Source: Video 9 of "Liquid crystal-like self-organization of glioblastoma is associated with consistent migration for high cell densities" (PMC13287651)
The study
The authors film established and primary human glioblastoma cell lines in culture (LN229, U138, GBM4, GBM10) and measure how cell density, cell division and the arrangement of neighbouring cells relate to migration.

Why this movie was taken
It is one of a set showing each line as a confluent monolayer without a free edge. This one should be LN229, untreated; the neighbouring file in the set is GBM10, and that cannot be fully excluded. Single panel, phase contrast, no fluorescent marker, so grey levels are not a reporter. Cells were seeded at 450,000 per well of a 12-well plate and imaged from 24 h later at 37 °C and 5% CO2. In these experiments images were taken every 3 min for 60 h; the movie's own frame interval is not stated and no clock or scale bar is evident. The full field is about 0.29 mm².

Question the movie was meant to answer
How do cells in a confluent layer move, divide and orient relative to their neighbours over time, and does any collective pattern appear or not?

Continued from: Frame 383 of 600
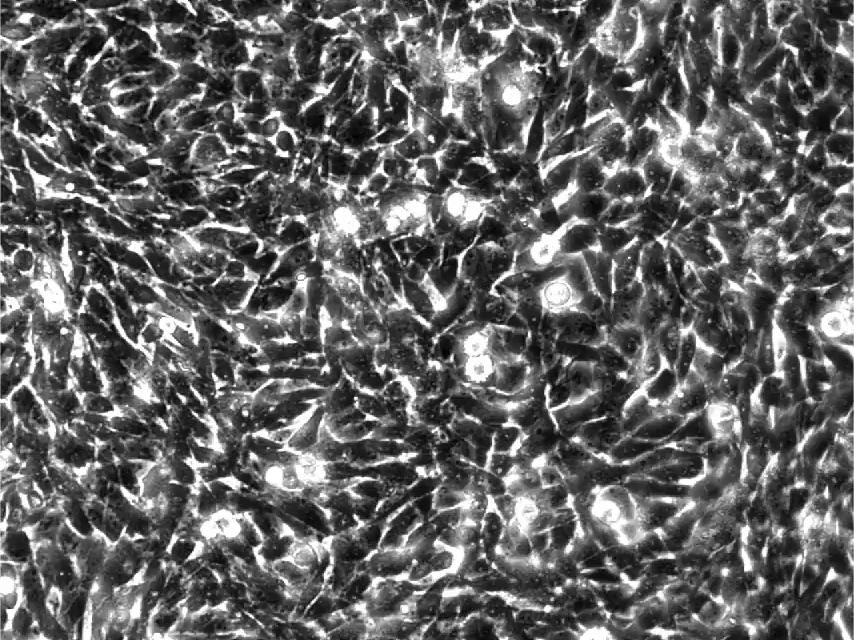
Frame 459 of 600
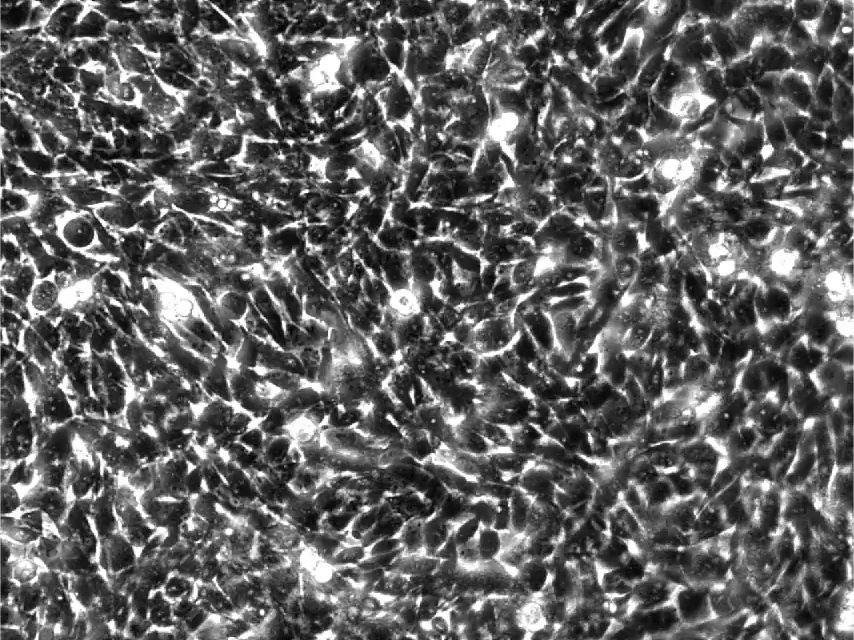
The glioblastoma cells keep the slanted left-hand domain while packing below and right of centre turns over. Spindles left of centre re-form that slant close to the midline by the later part of the interval, after shorter, mixed packing there. The flat-lying spindles in the lower middle are lost; cells briefly radiate around a bright cell, then curve around an oval group by the end. Contact steering probably rebuilds order this way, and both arrangements resemble small orientation defects.

Left of centre, a round cell becomes an irregular bright clump in place, then a paler, flatter patch. That fits division with re-spreading, though a blebbing, dying cell could look similar. The central pair turns, then fades; its fate is unclear. A larger cluster right of centre becomes elongated, then pale.

Cells look smaller and tighter across much of the layer, supporting rising crowding, yet they have not jammed. Dark, rimmed round bodies also appear, perhaps vacuoles or enclosed cells.

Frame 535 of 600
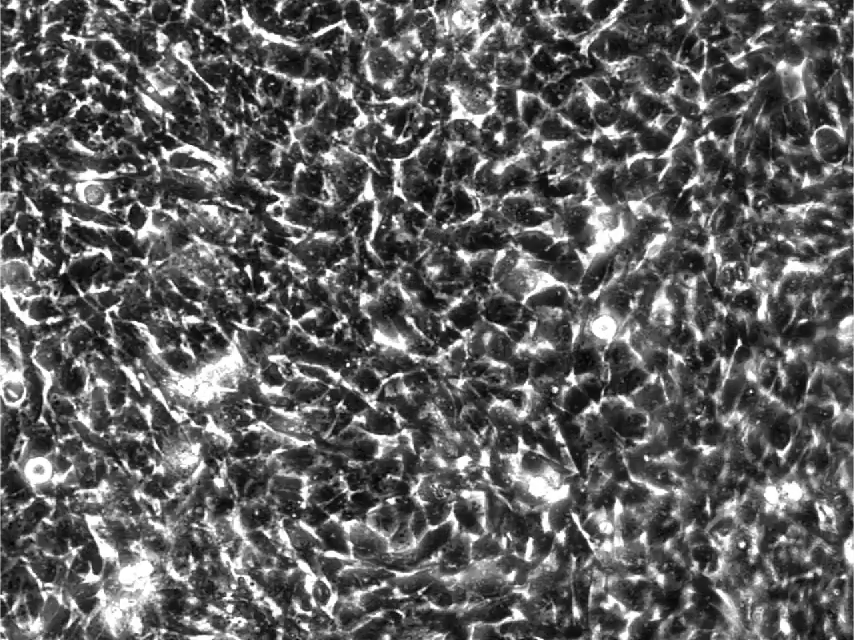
The glioblastoma cells hold the axis of their most durable domain while its alignment weakens slightly. On the left, spindles keep and even sharpen their shared slant through the first half of the interval, while two bright clumps beside them turn granular, pale and merge into the layer, by re-spreading or by breaking down. Later, shorter cells in mixed directions interrupt the band, yet the remaining spindles keep the same slant. Contact steering probably sustains this axis, while rising crowding may be shortening the cells that carry it.

In the lower middle, cells curve around an oval group at nearly the same site for most of the interval, with flat-lying arcs below it at the end, so some defect-like patterns can persist while cells around them turn over. Right of centre, flat spindles form midway, then give way to polygons again.

The rimmed dark bodies come and go quickly, which favours rounded or temporarily enclosed cells over stable vacuoles. A bright cluster in the lower right disperses or flattens, and a new touching pair there is possibly dividing.

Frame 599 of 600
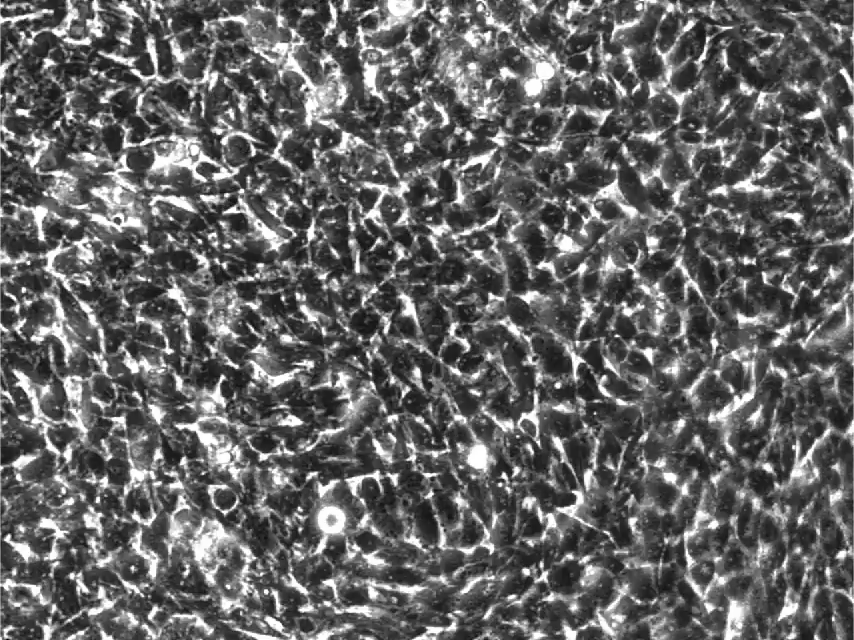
The glioblastoma cells end the movie crowded but still rearranging, with order confined to patches. In the lower middle, spindles sharpen into a bend midway, from flat-lying below to steep on its inner right side, and flat arcs still hold beneath short, steep cells at the end. This site thus outlasts much turnover around it, probably because contact steering keeps turning cells along the same curve. On the left, shorter, mixed packing weakens the slant to its lowest about two thirds of the way through, then alignment partly recovers along nearly the same axis, so its decline is not one-way.

Division probably continues: left of centre a round cell becomes a touching pair, then fades quickly; near the top another has just become a pair. The left-hand clumps turn granular and pale, consistent with re-spreading or breakdown. A rimmed round cell in the lower middle stays unsplit for more than 20 frames, so rounding alone does not identify mitosis. Cells now shift less than half as far per frame as at the start, but packing still changes, so the layer has slowed without fully jamming or acquiring field-wide alignment.

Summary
Glioblastoma cells, very probably LN229, crawl on adhesive, probably actin-driven protrusions while neighbours restrict their paths and divisions add bodies. By frame 27 cells spread broad lamellae into the central pocket; by frame 53 most original gaps had closed, and more cells were slender. Spindle cells then formed parallel streams (frames 67–97), which loosened and re-formed along other axes. Patches met at angles right of centre (173–241), gave way to polygonal packing (by 271), then rebuilt (307). A slanted left-hand domain lasted longest: it held nearly one axis from about frame 276 to the end, strongest around 400–500 and weaker afterwards. A bend in the lower middle persisted late (459–599). Round cells became pairs and flattened in place repeatedly, most clearly at frames 79–95, 184–200 and 227–241; one cell instead split into three lobes that merged again (207–225). As the cells became smaller and tighter, displacement per frame fell to less than half its early value, mostly before frame 250 and more slowly after. Contact steering probably creates order, while crawling and perhaps rounding disrupt it. Real times are uncertain: 600 frames fit 60 h if every second image was kept, about 6 min per frame. Dividing cells stay round about 4–7 frames and split between consecutive frames, which fits that better than 3 min, but does not prove it.

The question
The movie answers largely. Cells keep rearranging without a free edge, so the layer slows but does not fully jam. Cells divide in place and re-spread, although most daughters cannot be traced for long and no effect of division on migration can be shown. Large-scale self-organization does not appear: patches share an axis and meet at defect-like junctions, but no axis spans the field at any time. In the GBM4 monolayer of the same set one axis comes to dominate much of the field, about four times more strongly than ever here; the GBM10 monolayer stays a cobblestone with even less local order than LN229. Local alignment in LN229 is highest around frames 50–200 and then declines as cells shorten. This agrees with models in which elongated glioma cells form streams more readily than round ones (PMC7244185), and suggests that crowding alone does not suffice. Whether neighbours in a patch move in opposite directions is unresolved here. One field per line limits generalization.

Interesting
1. In the lower left, a large round cell splits into three lobes (frame 207) that draw back into one body (by about 214) and flatten as a single broad cell. This is probably a tripolar mitosis with failed cytokinesis, a route to polyploidy. Confidence is high for three lobes, moderate for failed cytokinesis. Nuclear, tubulin and membrane reporters would test it.

2. Bright rounded objects rise from about 45 at the start, with a dip near frame 150, to about 65 at frame 241, then fall to about a dozen at the end. Proliferation may fall with crowding or medium depletion, or loose cells may re-attach or leave. The decline is clear; its cause is not. FUCCI, a death dye and medium replacement would separate these.

3. The lower-middle bend stays near one site while its surroundings turn over. It could be a pinned orientation defect, perhaps held by piled cells or the substrate. Confidence is moderate for persistence, low for cause. Confocal height and traction measurements across replicate fields would test it.

4. The upper clump changes repeatedly between compact, granular and rimmed forms while barely moving (203–271), and rimmed dark bodies appear later. These could be degenerating cells or cell-in-cell structures; confidence is low. Mixed cells with two membrane colours and a caspase reporter would decide.

